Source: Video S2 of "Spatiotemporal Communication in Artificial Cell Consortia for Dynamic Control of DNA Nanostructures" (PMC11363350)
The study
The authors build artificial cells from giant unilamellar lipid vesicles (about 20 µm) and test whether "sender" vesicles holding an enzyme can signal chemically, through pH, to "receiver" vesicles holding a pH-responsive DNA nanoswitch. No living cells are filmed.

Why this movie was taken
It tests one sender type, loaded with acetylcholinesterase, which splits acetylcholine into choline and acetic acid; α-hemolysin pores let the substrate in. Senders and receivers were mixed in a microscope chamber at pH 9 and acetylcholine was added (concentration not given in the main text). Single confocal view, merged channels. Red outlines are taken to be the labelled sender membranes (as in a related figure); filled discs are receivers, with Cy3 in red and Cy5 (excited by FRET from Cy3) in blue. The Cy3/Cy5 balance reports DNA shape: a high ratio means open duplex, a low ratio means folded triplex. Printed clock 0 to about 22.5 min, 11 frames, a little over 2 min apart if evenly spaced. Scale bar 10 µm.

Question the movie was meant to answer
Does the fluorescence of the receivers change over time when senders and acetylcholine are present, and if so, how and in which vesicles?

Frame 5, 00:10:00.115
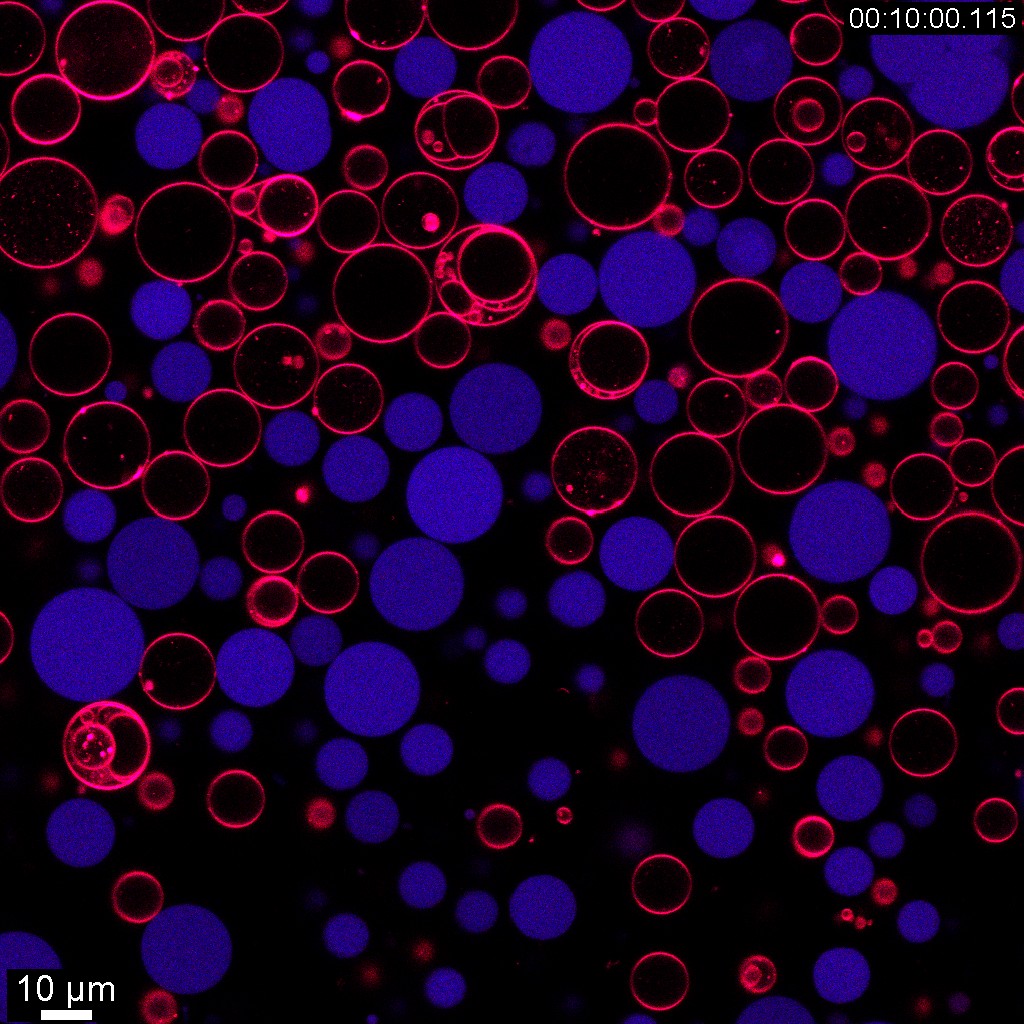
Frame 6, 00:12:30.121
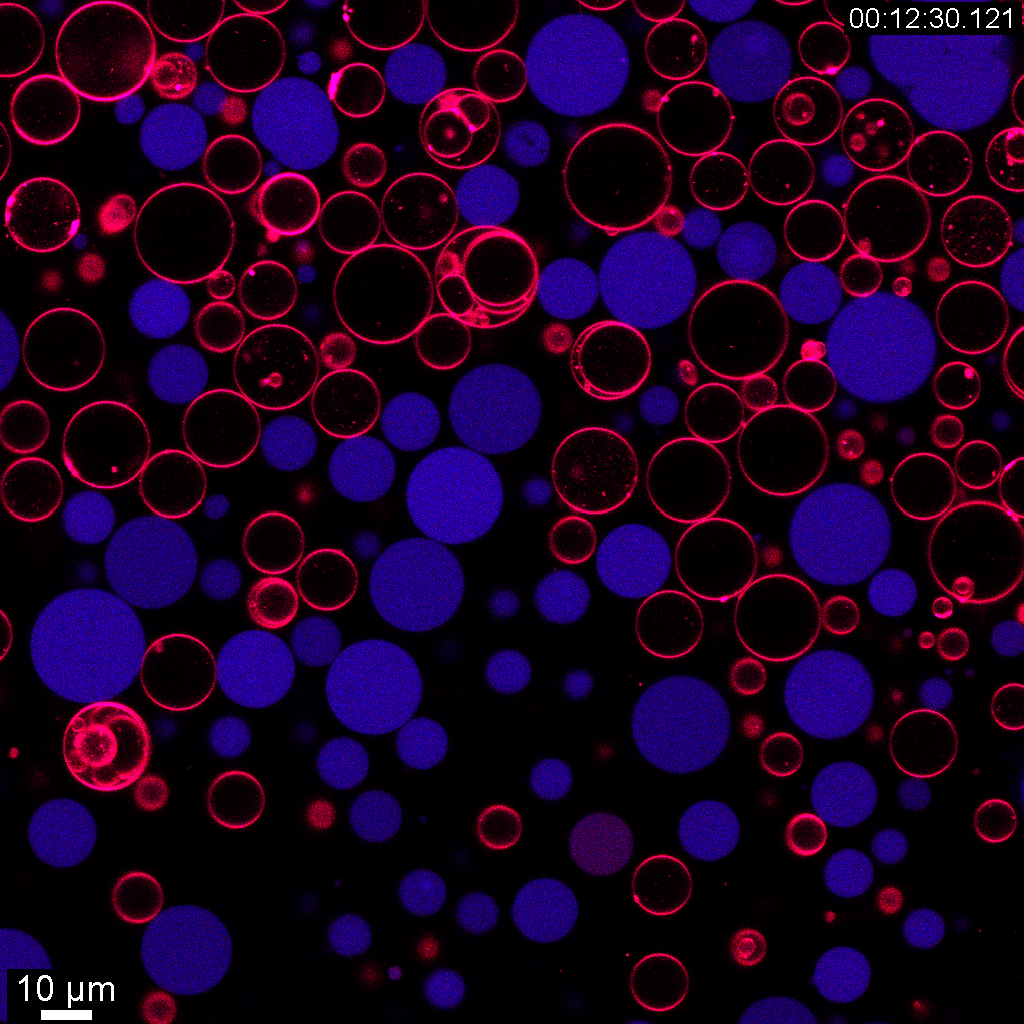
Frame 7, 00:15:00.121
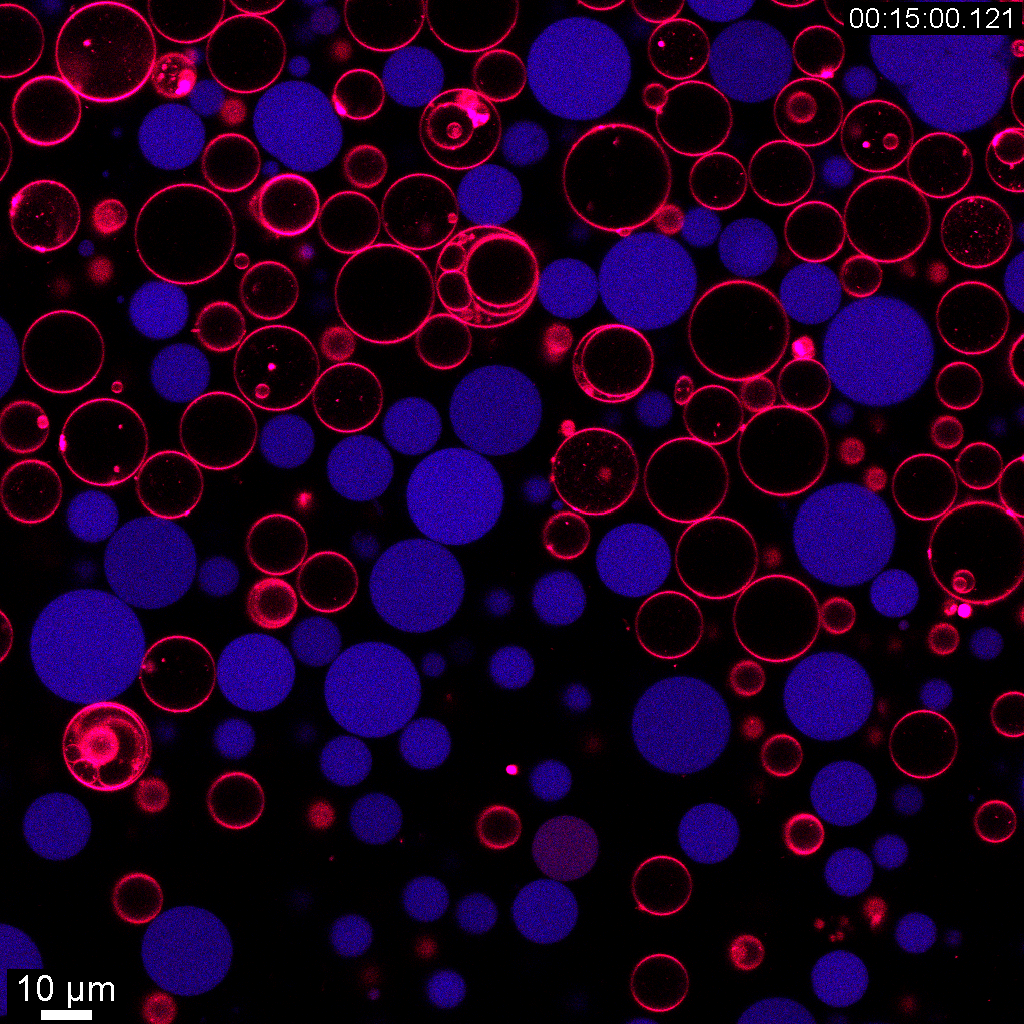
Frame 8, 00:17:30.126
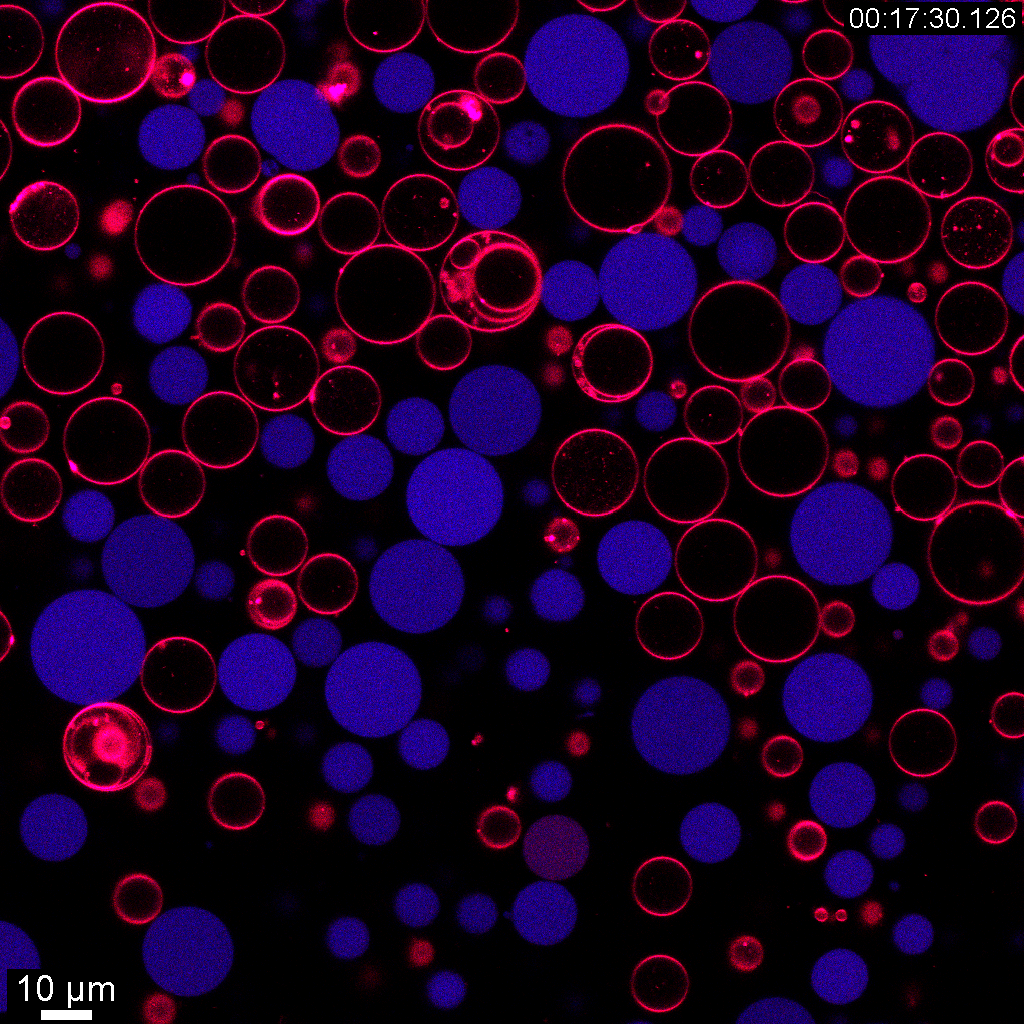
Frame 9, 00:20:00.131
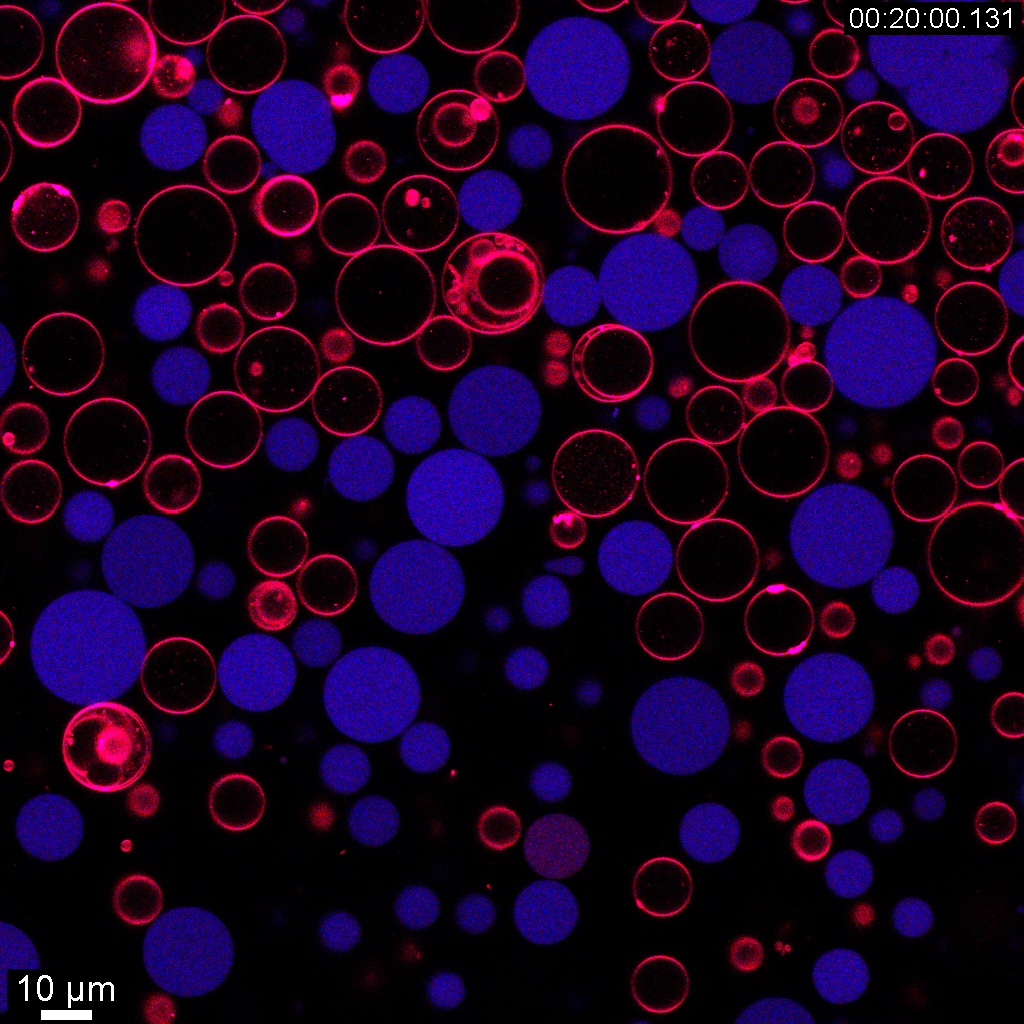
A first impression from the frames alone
One receiver settles at a stable intermediate Cy3/Cy5 balance instead of folding like its neighbours. Frames: once in focus (frame 6), its Cy3/Cy5 ratio is about 2.6 times that of neighbours and stays near 0.7 for 10 min, while the others sit near 0.25 to 0.27. The earlier measurements (Cy3 down to about a quarter, Cy5 up by about a quarter) put the starting ratio near five times the final one, so this vesicle looks like neither a fully open nor a fully closed population. Knowledge: a small lumen that lets weak acid through should equilibrate with the medium in much less than 10 min. Inference: a stable intermediate fits a mixture of working and non-working DNA (missing Cy5 or strand mismatch), extra Cy3-channel dye in the lumen, or strong internal buffer. A tight membrane is less likely because no catching up is seen. If the lumen really holds a higher pH, receivers would not all read the same signal, which matters for using them as sensors. Its state before frame 5 is unknown, so it may never have had the normal starting ratio.

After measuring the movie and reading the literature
One vesicle sensor reads steadily half-way between states
In one movie, 1 of about 50 artificial-cell pH sensors, a vesicle that drifted in late, kept a steady colour between the open and folded states for its last 10 minutes; its cause was not tested, and faulty contents are a likelier guess than a truly different pH.

What is seen: one vesicle in one movie. The cause is untested, and the tests that would show it (direct Cy5 excitation, acceptor bleaching, a second pH dye, its state before acid) cannot be run on a merged movie.

The receivers hold a DNA strand that folds as pH falls, bringing Cy5 near Cy3. As the senders make acetic acid, the receivers go from a Cy3/Cy5 ratio of 1.27 to 0.25 in a tight group. One of about fifty does not belong. It appears as a blurred cap at 10 min where nothing was visible before. In focus it reads 0.70-0.72 in five of five frames, with no significant slope, while its nearest neighbours read 0.24-0.27. Both colours fill the lumen evenly, with no red ring and ordinary texture.

It was never seen before the acid, so it cannot be said to have failed to fold. Simple lateness is unlikely because it stays flat. The one comparison newcomer that followed the population is weak support, since it arrived during the switch and was lost in several frames. The blurred first view, 0.76, is slightly against perfect flatness.

Two readings fit the two intensities equally well. Half-open DNA at 0.65 of usual content would mean a pH near 7.3 by the authors' PBS calibration, beside neighbours at about 6 or lower. About half the usual folded DNA plus donor-only light does as well. I favour the second, by inference: a vesicle with no base source should not hold such a difference against a permeant acid, with pore protein in the shared medium. The authors' nuclease and control-DNA receivers show that DNA unable to transfer energy gives a fixed, redder ratio. Against it, all receivers came from one inner solution, and nothing shows why one should be faulty. Contamination, exchange with a sender and carry-over stay open.

It did not repeat in either other movie (0 of 2). S3's bright magenta vesicle is clipped and mottled and does not count. In S1 all 14 tracked receivers switched, with small lasting offsets partly tied to brightness.

The paper does not mention it; Fig. S18, which plots this experiment, averages ten chosen vesicles. Uneven contents in emulsion-transfer vesicles are already recognised. What remains is a modest caution for single-vesicle sensing, based on one vesicle.

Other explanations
1) Higher lumen pH (about 10%). FOR: relative FRET 35% of folded (open 20%) lies between pH 7.5 (28%) and 7 (50%) on Fig. S5, about 7.3, versus about 6 or lower for neighbours; this calibration is 500 nM DNA in PBS, not GUV lumen. Explains both channels and steadiness. AGAINST: inference from weak-acid equilibrium that over one pH unit cannot be held against 10-15 mM acetate without a source; α-hemolysin is added to the shared medium. Not tested in this vesicle.
2) Red-label (DOPE-LRB) or sender material in the lumen, or fusion with a sender (about 15%). Sender red/blue is about 3.2, so optically the same as the best class. AGAINST: a lipid dye should mark the rim or spots; none seen.
3) Oil-rich or multilamellar shell, altered ions, or a binding partner (about 9%). Not tested.
4) Slow acidification still under way (about 4%). FOR: frame 5 reads 0.76, slightly higher. AGAINST: slope compatible with zero for 10 min. The only comparison arrival (1 vesicle) is weak evidence: it entered at 5 min, during the switch, not after it, was lost in frames 6, 8 and 9, and stayed in the upper 2-10% of the population.
5) Overlap, saturation, noise or imaging bleach (<2%): excluded by profiles and values.
6) DNA leakage alone (<1%): one S3 receiver dimmed by about a quarter in Cy3 while keeping close to the population ratio.

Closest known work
Nearest opened: PMC11363350 (the source). Nuclease-loaded and control-DNA receivers have a ratio that does not follow pH: same kind of failure, but whole populations, complete, at about 3.5 or more. Left as new: only one spontaneous partial case at 0.71, cause unknown.
PMC13266705 (QuantGUV, opened, passages): emulsion-transfer GUVs differ individually in content through leakage, random encapsulation and bursting; concentration, not a ratio sensor.
PMC6406578 (opened, passages): weak-acid entry into DOPC vesicles and how buffer slows it; LUV populations, no outliers. It also warns that reported acid permeabilities in GUVs differ tenfold, which weakens any exact timing argument.
Abstract only: PMC10127275 (encapsulation 11.4±6.8%), PMC9007528 (fast ammonia transport synchronises a heterogeneous vesicle population), PMC8233306 (pH-driven DNA triplex in synthetic cells).
Search limited to PMC titles and abstracts, seven queries.

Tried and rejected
Overlying sender membrane (flat red profile, no rim). Noise (0.008 error against a 0.46 difference). Saturation (lumen means 53 and 75 of 255). Pure control-DNA carry-over (ratio about 4) does not fit 0.71 unless mixed. S3 bright vesicle as a repeat (clipped, mottled). Late arrival as a control: two newcomers besides the outlier were found. (165,189) was lost after one frame. (858,83) fell 0.66, 0.38, 0.32, 0.28 in frames 3, 4, 5, 7 and rose to 0.32 in frame 10, when a sender touches it: suggestive only. Other automatic hits above 0.38, e.g. (120,386) frame 4, (114,393) frame 5, (301,33) frame 6 and (295,32) frame 10, were not inspected one by one; the last two may be the same dim vesicle at about 0.4, a possible milder outlier or a background effect.

